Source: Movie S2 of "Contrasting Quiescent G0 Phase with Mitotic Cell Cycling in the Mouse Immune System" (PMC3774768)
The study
The authors use transgenic mice carrying the Fucci cell-cycle probes to follow quiescence and proliferation of lymphocytes in lymphoid organs, during differentiation and after stimulation.

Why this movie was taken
It belongs to the two-photon imaging of intact lymph nodes. A #639/#474 double transgenic mouse was injected in the rear footpad with TNP-KLH in CFA emulsion; three days later the draining popliteal node was dissected and kept at 37°C in oxygenated, superfused medium. Red is mKO2-hCdt1(30/120), a nuclear marker of G1 and G0; green is mAG-hGem(1/110), a nuclear marker of S/G2/M. Second harmonic generation was also collected, and is probably the blue channel, though the paper does not state its colour. Single panel. The caption gives one image every 30 s for 30 min, z step 5 µm, shown as 10 µm thick stacks; the file has more distinct frames than this implies, so time per frame is unsure. No clock or scale bar is visible in the supplied frames. The caption cites Fig. 2e, apparently meaning Fig. 5e.

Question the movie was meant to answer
Which Fucci signals do cells in a draining lymph node show after immunisation, where are they, and what do the cells do over time?

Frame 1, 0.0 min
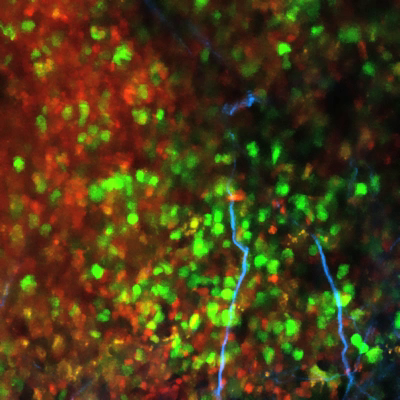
This is a lymph node draining the footpad, three days after antigen in adjuvant. In such nodes, lymphocytes crawl over a stromal network, and the few that recognise antigen leave G0, enlarge into blasts and divide. Fucci reads this out through two timed destruction systems: SCF-Skp2 removes the Cdt1 probe once S phase begins, so mKO2 persists in G0/G1, while APC/C-Cdh1 removes the Geminin probe from late mitosis through G1, so mAG accumulates during S/G2/M. Colour-coding phase does not identify cell type; T, B and other cells can all carry either probe. The movie asks where cycling and non-cycling cells sit, and whether both move.

The node already contains a proliferative response: many rounded, often large Geminin-positive nuclei crowd around and between the collagen fibres, which the second harmonic signal probably reveals. Smaller Cdt1-positive cells intermingle with them, so cycling and G0/G1 cells share this territory. To one side, the tissue is dominated by a dense, blurred Cdt1 signal with sparser Geminin nuclei, probably packed resting lymphocytes, perhaps a follicle. Granular material visible in both channels is probably autofluorescent contents of phagocytes rather than G1/S nuclei. One frame cannot reveal motility or division.

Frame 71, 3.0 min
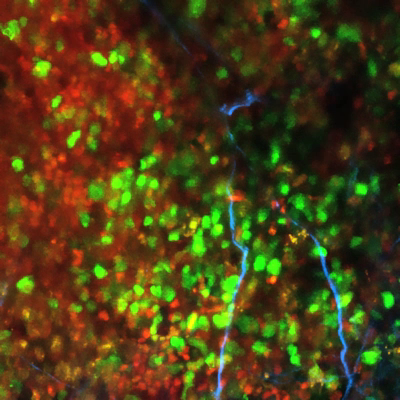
Lymphocytes carrying the Geminin probe are crawling, so being in S/G2/M does not anchor them here. In the Cdt1-dense territory, several Geminin-positive nuclei shift by about a cell diameter or more, some of them elongated, as expected when a nucleus is squeezed through packed neighbours. The row beside that territory regroups into a looser cluster. Two small bright bodies beside the big Geminin-positive cell near the lower end of the right-hand fibre slide onto it, share its outline and fade within about two minutes, probably by passing over or under it, while the big cell stays put. The collagen and granular bodies hold their places, so the tissue is not simply drifting; the granules' stillness also fits resident phagocytes.

Motility is uneven. A pear-shaped Geminin-positive body beside the central fibre, some neighbours and a few bright Cdt1-positive cells barely move, perhaps held by adhesive contacts or, for some cycling cells, nearing mitosis. I see no clear division. Brightness changes probably reflect cells moving in depth, because Fucci transitions normally take much longer. Crowding prevents reliable tracking of most Cdt1-positive cells.

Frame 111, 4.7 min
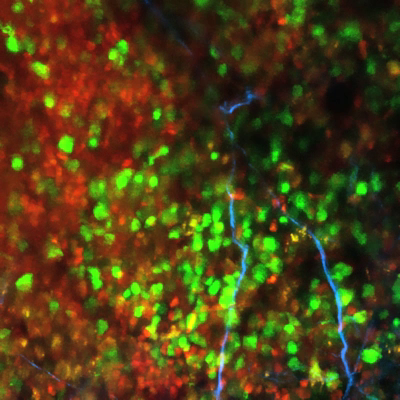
The Geminin-positive lymphocytes keep reshuffling while much of the tissue around them stays put, so cells in S/G2/M are still locally motile. Two large Geminin-positive bodies against the central collagen fibre become angular, then elongate and end up stacked closer together along it. They may be using the fibre or its associated stroma as a track, though overlapping cells could give the same outline. Between the row and the Cdt1-dense interior, a nucleus draws out into a thin dumbbell about two diameters long, as a nucleus squeezing through a narrow gap would, or as two cells in line. Deeper in that territory, an elongated nucleus shifts slightly and rounds up. Rounding can precede mitosis, but it also fits a cell pausing or turning.

The pear-shaped body now looks more like overlapping cells than a single cell nearing mitosis: it has shrunk and resolved, and a neighbour has approached from the fibre side. Several large Geminin-positive cells remain in place, so motility varies even among cycling cells. No division is identifiable.

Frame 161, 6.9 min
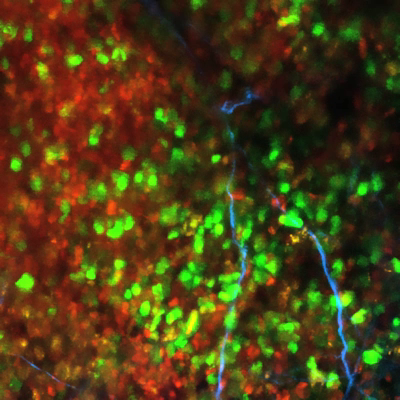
A Geminin-positive cell has reached the right-hand collagen fibre and spread along it, showing again that lymphocytes in S/G2/M can migrate and change shape. The cell probably started as the large rounded nucleus between the two fibres; if so, it covered about two cell diameters, arriving as a compact body and then stretching along the fibre beside the granular phagocyte-like body. The smaller cell at its rear was already there and did not move, so the migrant came up against it; that cell's mixed signal is probably overlap. This is better evidence than the central fibre gave for guidance by collagen-associated stroma, because the cells there stay put and merely flatten and separate into several bodies.

Below the row beside the Cdt1-dense territory, Geminin-positive cells gather into a tighter cluster. The brightest round nucleus inside that territory slides about one diameter toward the row, overlaps a Cdt1-positive neighbour and fades over a minute or more, probably by crawling out of the imaged depth; no daughter pair marks a division. An elongated nucleus with both signals stays near the central fibre, either at G1/S or two stacked cells.

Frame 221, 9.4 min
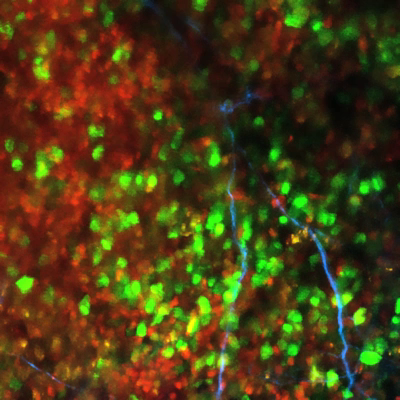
The Geminin-positive lymphocytes now look like stop-and-go crawlers whose contacts are brief. One nucleus enters the space between the Cdt1-dense territory and the upper central fibre, travels about two to three cell diameters, slows, and halts beside the fibre over a small Geminin-positive cell already sitting there. That displacement is cell migration during S/G2/M, probably actin-driven, rather than drift, since the fibre and granular bodies stay put.

The cluster I called tighter soon loosens. It forms a curved mass, one cell peels off, moves about a cell diameter and then hardly moves, while the rest dims and regroups. The cell spread on the right-hand fibre leaves within about a minute onto the fibre's outer side and joins the group there, so it passed the strand, or over or under it, and my guidance reading weakens: this was a short contact, not sustained tracking.

A bright group appearing abruptly left of the central fibre probably rose from another depth. The central fibre itself has begun to fade without moving, so the sampled depth is probably shifting slowly. The large isolated cell and the dual-signal elongated nucleus persist; still no clear division.

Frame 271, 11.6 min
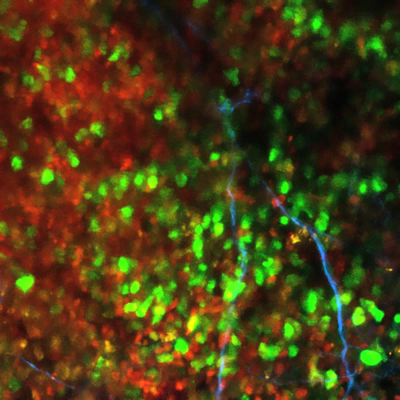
The Geminin-positive lymphocytes keep up their stop-and-go crawling, and one shows the switch from travelling to probing. It enters from the outer side of the right-hand fibre, advances a little over one cell diameter in about a minute, then slows beside the mixed-signal cell near that fibre. There it elongates, bends around a small Cdt1-positive cell and becomes lobed, which probably means a nucleus deformed by squeezing past a neighbour. The lobes could also be two overlapping cells; they do not separate into paired daughters.

The mixed-signal neighbour, the large oval Geminin-positive cell below it and the isolated cell across the field barely move, so the difference in motility is between individual cells, not between S/G2/M and G0/G1 alone. Between the fibres, two Geminin-positive bodies converge into one elongated mass, probably by contact or overlap. The cell that halted at the upper central fibre slides on past its small round neighbour and dims, leaving that neighbour where it was, so the stop was brief too.

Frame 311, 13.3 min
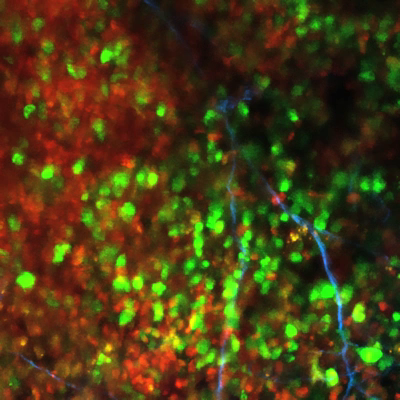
The lobed Geminin-positive cell beside the right-hand fibre resumes travel in the same inward direction and crosses to the fibre's inner side. It covers about three cell diameters in under two minutes, first stretching toward the fibre, then gathering into a bright body across it and ending compact beside a dimmer Geminin-positive neighbour. The most likely process is amoeboid, actomyosin-driven crawling with a deformable nucleus, so a collagen strand does not confine this S/G2/M cell. It may pass above or below the strand, and it briefly shares its outline with a cell already resting on the strand's outer side, so the two could have exchanged places. Two bodies enter that overlap and two leave it, which argues against division.

Along the central fibre, the broad Geminin-positive mass draws out into a column and then resolves into stacked bodies, probably separate cells sharing the fibre's associated stroma. The mixed-signal cell and the large isolated and oval cells still hold position. The oval's interior looks uneven only at the end, too little to call mitosis. Within the Cdt1-dense territory, Geminin-positive nuclei continue to reshuffle and change depth.

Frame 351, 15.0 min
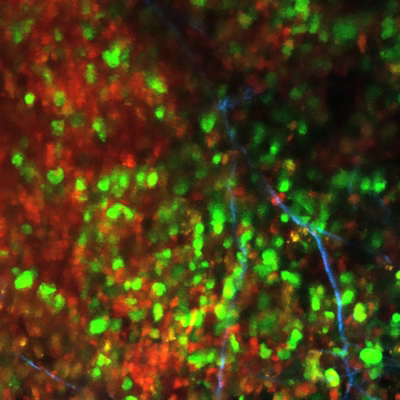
The Geminin-positive pair inside the right-hand fibre breaks up, so this was another brief contact. The bright cell first leaves the fibre and merges in outline with its dimmer neighbour into one broad, lobed mass. That mass draws out, and an elongated body travels one to two cell diameters toward the central fibre while another stays nearer the right-hand one. Two migrating cells disengaging fits best, since they were already distinguishable and I see no rounding beforehand, though overlap hides which is which.

At the lower edge of the Cdt1-dense territory, two more cells appear to crawl: one advances about two diameters along that margin, slowing as it goes, and another approaches the large isolated cell and settles close by. S/G2/M cells thus move in differing directions, arguing against shared drift or flow.

The large oval's interior is uniform again, so its earlier unevenness was not mitosis. The isolated and mixed-signal cells still hold position.

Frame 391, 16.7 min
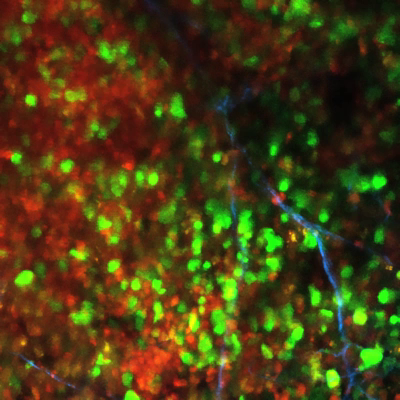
Geminin-positive lymphocytes are exchanging neighbours between the two fibres. A group there takes on a branched outline, separates into a compact rounded cell and two bodies nearer the central fibre, then draws into a long mass and parts again. Rounding followed by parting can resemble mitosis, but several bodies were already present and I see no matched daughters; crawling cells making short contacts fit better. The central fibre has now lost about three quarters of its initial second harmonic signal while keeping its place, so the sampled depth is probably shifting, and a cell that brightens or fades here need not have migrated.

At the bend of the right-hand fibre, a Geminin signal shifts from the outer to the inner side and becomes a compact cell beside the granular phagocyte-like body. This is probably a second S/G2/M cell passing the strand, though overlap in depth could mimic it. Another leaves the Cdt1-dense interior toward the central fibre, elongating over about two diameters. The curved mass has dispersed, while the large isolated and mixed-signal cells remain nearly stationary.

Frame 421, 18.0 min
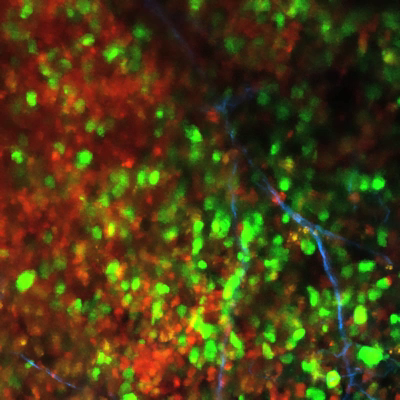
Geminin-positive lymphocytes near the central fibre keep making and breaking contacts. The branched group between the fibres has come apart: a compact body crawls out of it, elongates and joins cells beside the central fibre, covering roughly one to two cell diameters. Lower on that fibre, a compact mass draws out along the strand. Both fit crawling on stroma associated with the collagen, though stacked cells could exaggerate the stretching.

The cell that left the Cdt1-dense interior travels about two more diameters toward the upper central fibre, so its migration is persistent, while its smaller former neighbour hardly moves. Within the Cdt1-dense territory, another S/G2/M cell shifts about one diameter.

At the bend of the right-hand fibre, the cell beside the granular phagocyte-like body now sits rounded on the inner side, supporting its crossing. Its Geminin signal looks patchy, perhaps nucleoli or condensing chromatin, but there are no daughters. The mixed-signal, large oval and isolated cells essentially hold position.

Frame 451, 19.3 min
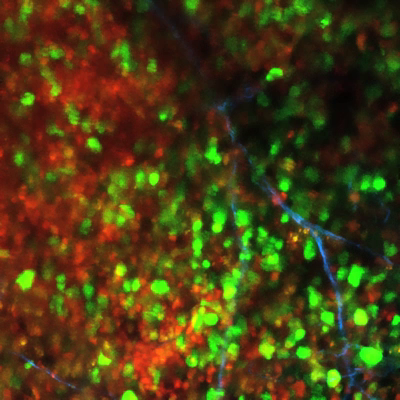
The S/G2/M lymphocyte heading for the upper central fibre ends its run against the small round Geminin-positive cell that had been sitting there. It advances about one to two diameters and the two now share one outline, so even this persistent migrant probably pauses at a neighbour.

At the bend of the right-hand fibre, the patchy cell first flattens toward the granular phagocyte-like body, then lengthens parallel to the strand. That reshaping, with no daughters, weakens my suggestion of condensing chromatin. Outside this fibre, an elongated body moves nearly one diameter toward it and becomes compact, with a smaller body alongside; their unequal size and overlap favour neighbouring cells over division.

The column on the central fibre again resolves into separate bodies, supporting stacked cells rather than one stretched cell. Near the upper fibre branch, a faint cell brightens while shifting slightly, probably crawling up into the imaged depth. The mixed-signal, large oval and isolated cells stay put, though the isolated one becomes more angular.

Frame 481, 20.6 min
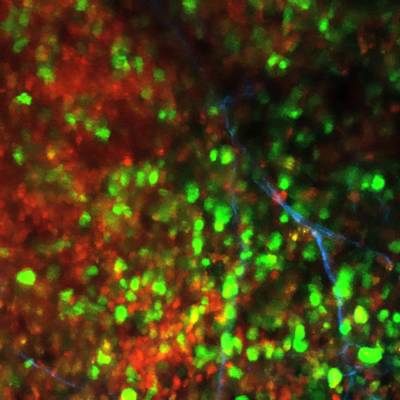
Geminin-positive lymphocytes converge on the right-hand collagen fibre from both sides, so S/G2/M cells keep exploring the stroma without a shared direction. The large cell outside it shifts less than one cell diameter, arrives as a compact body, then appears to stretch along the strand, as a soft nucleus would when a crawling cell spreads on a surface; a dimmer cell already lying there may supply part of that length. Lower down, a cell on the inner side elongates toward the fibre and rounds up small against it. At the central fibre, another passes to the opposite side within about a minute and merges in outline with the cells there, though it may have gone above or below the strand.

The pair at the upper central fibre becomes compact, then resolves into two side-by-side bodies. Since two cells had met there, brief contact and disengagement explains this better than division. Near the upper fibre branch, one elongated body also resolves into two, but both keep bright Geminin signal and neighbours could overlap, so mitosis remains unproven. The mixed-signal, oval and isolated cells hold position.

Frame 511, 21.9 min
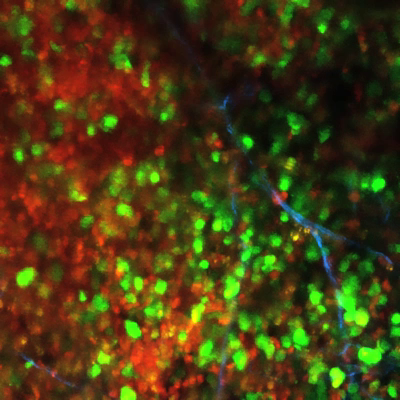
Geminin-positive lymphocytes resume crawling after brief contacts. The larger member of the pair at the upper central fibre elongates across the strand, then rounds up about one to two diameters away on its other side, while its smaller former neighbour stays behind. This strongly supports my reading of two cells disengaging rather than dividing, with S/G2/M cells passing over, under or through the gaps beside collagen.

At the right-hand fibre, the stretched cell first gathers into a compact body on the strand, then extends along it until its outline touches the mixed-signal cell; a smaller neighbour may bridge the gap. The lower central column loosens as bodies shift to the outer side of that fibre, and a round cell near the dense Cdt1 cluster elongates and moves about one diameter.

Near the upper branch, the two bodies draw apart. Both dim and blur, probably changing depth; early post-mitotic Geminin loss is possible but unproven. The isolated cell reshapes in place, and the large oval hardly changes.

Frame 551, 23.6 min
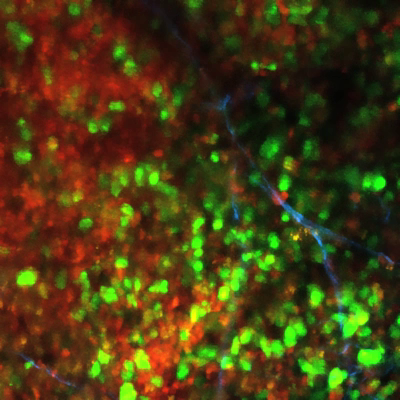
Geminin-positive lymphocytes keep crawling around neighbours and collagen, so S/G2/M still does not confine them. At the right-hand fibre, the stretched cell shortens into a broad mass pressed against the mixed-signal cell. It then ends largely below and inside that neighbour, which hardly moves, while an arm of Geminin signal reaches across the strand. A deformable cell sliding around a fixed partner fits best, although outlines overlap and the arm may be a second, smaller cell. The cell that crossed the upper central fibre moves another one to two diameters outward, dimming and blurring, probably as it changes depth.

Beside the dense Cdt1 cluster, the large angular cell appears to travel nearly two diameters along its edge. Its gain in mixed signal is probably overlap, not a phase change.

Beyond the upper fibre branch, the two bodies that drew apart stay about two small nuclear diameters apart. A thin Geminin-positive thread joins them for about half a minute, and their combined signal falls by about two fifths. Daughters leaving mitosis and destroying Geminin could look like this, making them the best candidate so far. One nucleus stretched between two lobes, or two cells sinking from the imaged depth, would too, and no rounded mitotic parent was seen.

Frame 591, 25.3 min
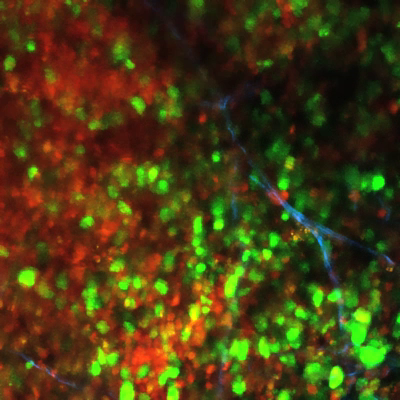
Geminin-positive lymphocytes trade partners along the right-hand collagen fibre, where mobile S/G2/M cells slide past neighbours that stay put. The large cell pressed against the mixed-signal cell leaves the strand, gathers below that neighbour on its outer side, then lengthens until it touches the large oval cell. A smaller cell travels the other way, up the strand and along its inner side, covering about one to two diameters and ending compact near a cell already there. Opposite paths beside the same strand again point to individual crawling rather than flow.

The angular cell advances steadily, about one to two diameters, across the dense Cdt1 cluster and becomes curved. Its mixed signal fades to plain Geminin, supporting overlap over a phase change.

Beyond the upper branch, the two linked bodies draw together into one dim, elongated outline as their combined Geminin signal nearly halves again. Coming back together favours one lobed nucleus or two neighbours over daughters, although daughters destroying the probe could also dim like this. Bodies on the central fibre line up into a column again. The isolated cell rounds slightly in place, too little to call mitosis.

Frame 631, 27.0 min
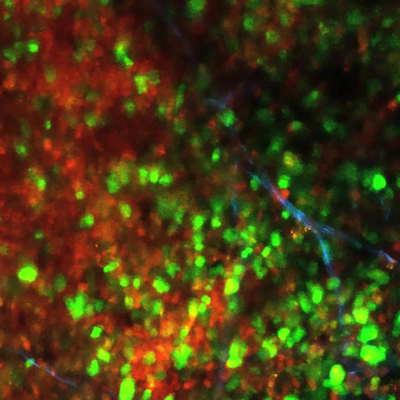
Geminin-positive lymphocytes let go of neighbours as readily as they took them up. The large cell that bridged the mixed-signal and large oval cells pulls away from the mixed-signal cell, rounds up, and ends compact beside the oval. The mixed-signal cell hardly moves, so the mobile cell probably retracts a trailing attachment. Rounding without daughters again fits pausing rather than mitosis. At the right-hand strand, the small cell that had travelled up it leaves its partner and advances about another diameter onto the strand, dimming as it goes, so the contact interrupted its run without ending it.

At the lower margin of the Cdt1-dense territory, a broad lobed Geminin-positive body forms and shifts about a diameter toward the isolated cell, which keeps its place; several cells probably overlap there. On the dense Cdt1 cluster, the curved cell draws out, moves about one diameter and broadens, though another cell could have replaced it.

On the Cdt1-territory side of the upper fibre branch, a dim nucleus brightens within about a minute and touches the strand, probably rising in depth. Beyond that branch, the paired bodies fade almost to background, about a tenfold loss since 21 min, while dim nuclei nearby keep their brightness. Geminin destruction after division or departure from the imaged depth would both do this, so division remains unproven.

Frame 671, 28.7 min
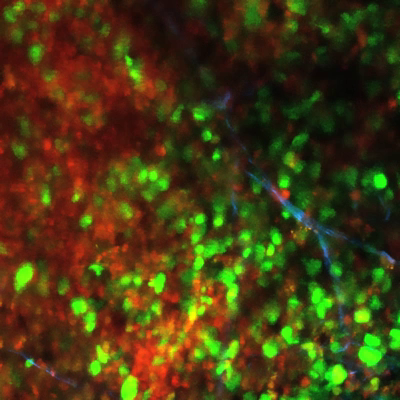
Geminin-positive lymphocytes keep crawling and trading partners, and one now follows a collagen strand persistently. The small cell on the right-hand strand advances another diameter or so, about four since 23.6 min, staying compact against the strand. This is the best evidence yet that S/G2/M cells can track collagen-associated stroma, though a single path proves no guidance. At the upper fibre branch another cell does the opposite: having touched the strand, it brightens, lengthens and turns back toward the Cdt1-dense territory, ending round about two diameters away without crossing. A smaller round body nearby is unequal in size, so a neighbour is likelier than a daughter. Inside that territory, a mixed-signal nucleus moves into line with a Geminin-positive one, making a single elongated outline.

Beside the central fibre, on its Cdt1-territory side, a dim cell brightens and stretches away from the fibre until it touches the neighbouring column, probably rising into the imaged depth as it crawls. The broad lobed body near the isolated cell rounds up, and a separate smaller cell approaches it from below and touches it.

The mixed-signal and large oval cells hold position, and the mobile cell stays against the oval, a longer contact than most. The isolated cell lengthens in place. I still see no convincing division.

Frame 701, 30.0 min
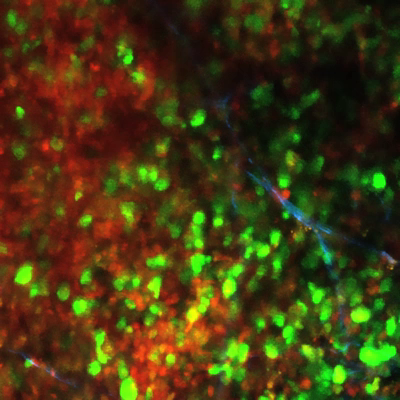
Geminin-positive lymphocytes end the movie as they have behaved throughout, sliding over neighbours and exchanging contacts rather than visibly dividing. The mobile cell beside the large oval first becomes angular, then moves around it to the outer side and stretches away. The oval hardly moves, so the longer contact did not stop the mobile cell crawling, though their outlines overlap.

Inside the right-hand strand, the lobed mass resolves into two unequal bodies, best explained by neighbours disengaging. Above them, the small cell that has been following the strand advances more than another diameter and lies on it at the end, about five diameters along in a little over six minutes. A dim nucleus on the inner side also puts out a lobe toward the strand nearby. Near the isolated cell, the smaller cell that had touched the rounded body withdraws downward, covering one to two diameters, and joins a pair below.

Within the Cdt1-dense territory, the aligned nuclei separate again; two were already distinct before they lined up, so this is not evidence of division. Overall, the movie shows S/G2/M cells that are locally motile, with marked differences between individuals.

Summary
In a draining node, antigen drives some lymphocytes out of G0. Fucci reports this: the Cdt1 probe marks G0/G1 and the Geminin probe S/G2/M. From 0 min, many Geminin-positive cells already crowd around the collagen fibres, mixed with smaller Cdt1-positive cells, beside a Cdt1-dense territory with sparser Geminin nuclei. Many Geminin-positive cells then crawl in stop-and-go fashion, deforming and meeting neighbours briefly. One appears to pass the right-hand fibre at about 8 min and another at about 13 min; another persists from about 15 to 19 min toward the upper central fibre, pauses at a neighbour, then crosses by 22 min. From about 22 to 30 min, a large cell slides past the mixed-signal cell, then around the large oval, while a small cell follows the right-hand strand for about five diameters from 23.6 to 30 min. Some cells hold position throughout. No division is proven. The central fibre loses nearly all its second harmonic signal while the right-hand fibre's upper branch emerges, so the sampled depth probably shifted slowly, and some appearances and losses are not migration.

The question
The movie answers partly. Both Fucci signals are present, and their locations are clear at 0 min and persist at 30 min: Geminin-positive cells are abundant around the fibres, intermingled with Cdt1-positive cells, and sparser in the Cdt1-dense territory. That S/G2/M cells move is well supported by continuous paths around 9, 13, 15–22 and 23–30 min, in differing directions; whole-field sideways shifts are four small jumps totalling about half a cell diameter. Cdt1-positive motility is barely resolved because those cells are crowded, so the two phases cannot be compared. Cell types and the territory's identity remain unknown. No phase change was securely followed. The file holds 71 distinct images, which at the stated 30 s would span 35 min, so speeds are uncertain, and without an unimmunised node the response cannot be attributed to antigen.

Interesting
1. The large isolated and large oval Geminin-positive cells stay put from 0 to 30 min while others crawl. They may be adherent blasts, cells in late G2, or another cell type. Both appear to grow, probably because they come into the imaged depth. Confidence in the immobility is high, in its cause low. Lineage and DNA-content staining, with longer tracking, would test this. The mixed-signal cell beside the right-hand fibre is equally still; it could be at G1/S, a stack of two cells or an autofluorescent phagocyte, which thin sections, spectral unmixing and EdU would separate.

2. Beyond the upper fibre branch, one Geminin-positive body resolves into two at about 20 min. They draw apart, are briefly joined by a thin thread at about 23 min, come back together and lose about nine tenths of their signal by 27 min. This could be mitotic exit, a nucleus stretched into two lobes, or neighbours leaving the imaged depth. Confidence in division is low. Deeper stacks with a chromatin marker would decide.

3. A dense Cdt1-positive cluster near the lower central fibre brightens steadily from the start, by about two fifths by 30 min, as the fibre there fades and the Cdt1-dense territory dims by about a fifth. It could be G0/G1 cells gathering, but a depth shift is likelier. Deeper stacks with drift correction and sparse labelling of Cdt1-positive cells would decide.

